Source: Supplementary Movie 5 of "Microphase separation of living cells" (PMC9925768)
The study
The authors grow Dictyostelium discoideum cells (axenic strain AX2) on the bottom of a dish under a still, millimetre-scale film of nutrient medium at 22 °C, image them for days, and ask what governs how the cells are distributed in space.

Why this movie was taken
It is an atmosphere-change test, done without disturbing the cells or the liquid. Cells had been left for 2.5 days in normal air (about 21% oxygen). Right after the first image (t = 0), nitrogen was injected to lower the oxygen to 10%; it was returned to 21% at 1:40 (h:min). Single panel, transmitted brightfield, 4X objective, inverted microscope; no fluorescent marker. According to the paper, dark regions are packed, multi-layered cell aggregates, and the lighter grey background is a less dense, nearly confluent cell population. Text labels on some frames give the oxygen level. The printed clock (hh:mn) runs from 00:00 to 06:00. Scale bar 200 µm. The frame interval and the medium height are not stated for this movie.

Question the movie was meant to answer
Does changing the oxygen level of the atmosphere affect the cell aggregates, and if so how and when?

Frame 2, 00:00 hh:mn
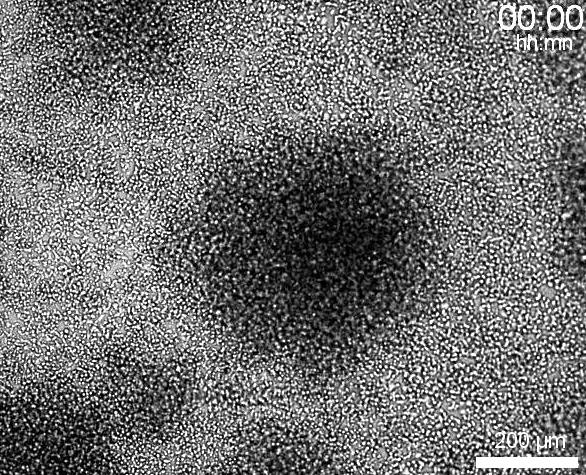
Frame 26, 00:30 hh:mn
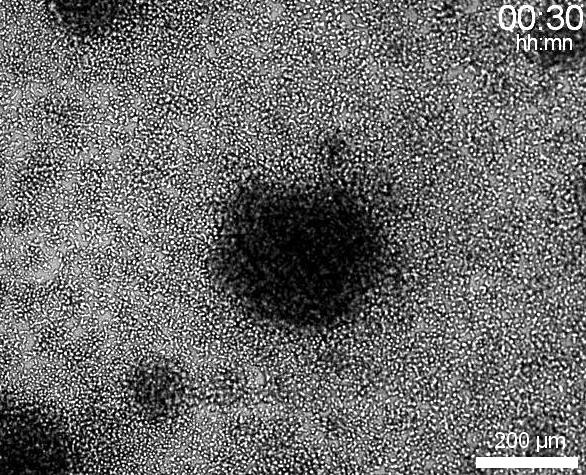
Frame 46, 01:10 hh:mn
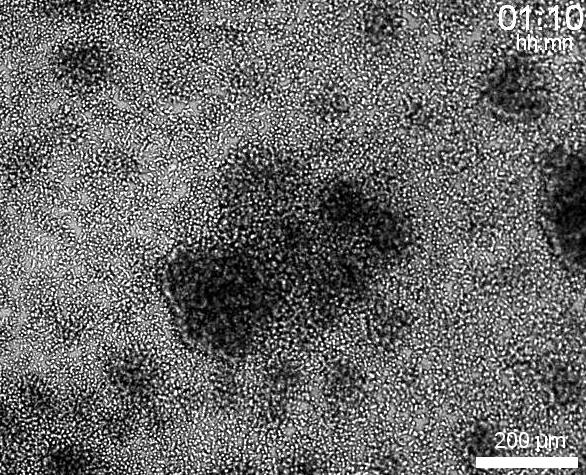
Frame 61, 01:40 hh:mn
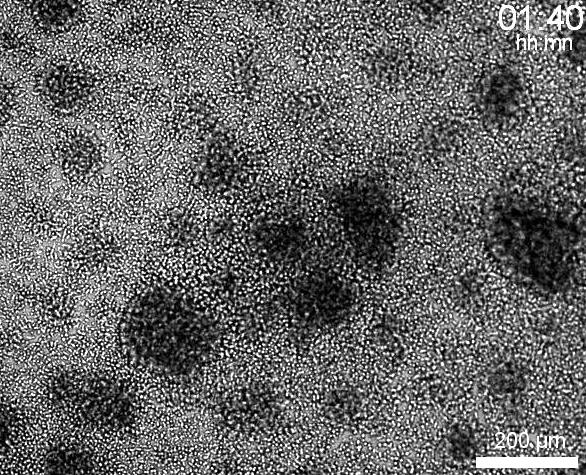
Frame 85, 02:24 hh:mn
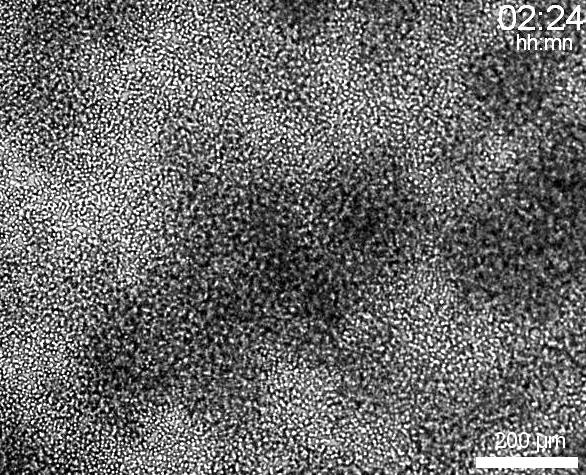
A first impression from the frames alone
The mound divides by migrating and leaving a wake that recondenses, not by symmetric pinching. Seen: by 00:44-00:56 the dense body is offset toward the lower left with a defined outer edge, while the opposite flank thins to a diffuse trailing zone. That zone then condenses into several piles (01:06-01:28) as the front lobe keeps travelling. Inference: the mound becomes polarised as a group, and the new aggregates form from cells left behind. This differs from a droplet pinching in two or from each part shrinking in place, and could come from a self-made oxygen gradient or from locally lost cohesion.

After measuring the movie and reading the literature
Low-oxygen mound splits by leaving cells behind
In one amoeba mound filmed after oxygen was halved, one side thinned first, then the dense part moved about 0.2 mm away, and the material remaining at the old site separated into several smaller mounds.

Amoebae under a shallow liquid film gather into mounds whose size depends on oxygen supply. The source paper says that lowering oxygen makes mounds shrink and break. The question is how one mound breaks.

First, the limits. Single cells cannot be followed in this movie, there is no oxygen map, and only one mound is wholly in view. Where the pile cells came from, and what drove the motion, are therefore untested.

What is seen is clear in that one mound. It compacted and darkened after the oxygen drop. From about 00:14 to 00:40 its lower-left edge hardly moved (0.36 µm/min), while the dense core drew away from the upper-right flank. The dense lobe then travelled: its leading edge sped up from 1.7 to 3.9 µm/min and covered about 190 µm, while the mound's far edge stayed put. The half-dark remainder separated into piles. Background registration shows no drift, and sharpness is stable. The first reader's sequence needs one correction: thinning came before travel.

'Recondensing' needs care. In the last 25 minutes total darkness in the wake is flat while its peaks rise and gaps clear, which favours local regrouping. But one pile darkens clearly, another does not, and a fourth, small one shrinks and drifts off. Darkness is not a cell count, and equal exchange with the surrounding layer would look identical. Small aggregates also appear elsewhere.

Of two edge-cut mounds, the bottom-left agrees: core gone, flank retained, then sharpened. The top-left does not clearly agree; its residue gained darkness. This supports no statement about most mounds.

The cue is open. The lobe moved toward brighter ground, but lighting may contribute, and mounds wander in normal air. A coarse split analysis in normal air also found mostly unequal daughters, so asymmetry may not be specific to low oxygen. Global adhesion loss is a poor sole cause: EDTA gives spreading without new piles.

The paper reports the breakup but, in the text and Fig. 2c, not its mode. The nearest paper opened describes Dictyostelium swarms that shed clumps from the rear while following food. Others describe hypoxic aggregates fragmenting into travelling groups and hypoxic colonies leaving a trail. What remains new is the order of events in one mound under a uniform oxygen drop: a new case of a known kind. Sparse fluorescent cells followed through many splits, with and without the drop, would decide it.

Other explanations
1. Piles recruited mainly from the surrounding layer: about 25%. For: small aggregates also appear elsewhere in the field; top-left residue gained darkness. Against: flat wake darkness and continuous darkness at that site.
2. Symmetric pinching or breakup in place: about 5%. Against: fixed upper-right edge, about 190 µm advance opposite, no neck between equal halves. Late on, however, lobe and largest pile are equal in size.
3. Ordinary random motion coinciding with shrinkage: about 40% for the direction and travel. For: aggregates are very mobile in steady state; small aggregates in this field drift 0.3-4 µm/min in varied directions; mounds change shape and split in normal air (coarse). No unperturbed run at 2 min sampling exists to exclude it. It leaves the sequence intact and removes only a directed or oxygen-caused polarity.
4. Loss of cohesion as sole cause: about 10%. EDTA gives diffuse spreading with no new piles; partial local loss not excluded.
5. Drift, splice or focus artefact: <3%.
6. Optical effect: darkness depends on height and is saturated in the core, so total darkness falling 46 to 28 (frames 18-60) is not a cell budget; this also limits the flat-wake argument.

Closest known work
Nearest: PMC12130873 (opened, passages): Dictyostelium swarms advancing on food deposit clumps of cells at the rear; active-droplet model, rear cells lose the gradient above a critical size. Same: moving group, clumps shed behind. Differs: nutrient gradient, growth-driven and periodic, smooth boundary until pinch-off; here an oxygen drop, a diffuse flank, several piles.
PMC8650612 (opened, passages): Dictyostelium aggregates confined in hypoxia loosen, partly disaggregate and within 30-40 min move along the oxygen gradient as small loose aggregates. Same: hypoxia, fragmentation, group travel, similar timing. Differs: starved cells and confinement; no wake piles in the passages read.
PMC8378850 (opened, passages): hypoxic vegetative colony forms a ring (1.2 µm/min) leaving a trail of cells. Differs: no regrouping of the trail into mounds in the passages read.
PMC9925768 (source, opened): breakup stated, mode not.
PMC1847803 (abstract only): lateral line primordium, analogy only.
Left as new: only the order of events (flank thins, lobe travels, remainder forms piles) in one vegetative mound under an open, uniform oxygen drop.

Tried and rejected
Drift by registration: none. Cell-scale tracking: judged unworkable from texture correlation about 0.1, not attempted. Automatic splits in Movie 4 (normal air): 122 splits have smaller, fainter minor daughters (median area ratio 0.21, darkness -0.20) than 659 time-reversed merges (0.41, -0.11); 15% of splits are near-equal in area. At 20 min per frame many are likely threshold flicker at frayed edges, so not used as a repeat; if real, they would mean asymmetric splitting also occurs without an oxygen drop, which weakens an oxygen-specific claim. Background asymmetry as a density gradient: lighting not separable. Right-hand mound enters with a crisp front but its rear is out of view until late and no wake could be judged. Common drift of aggregates: directions mixed.

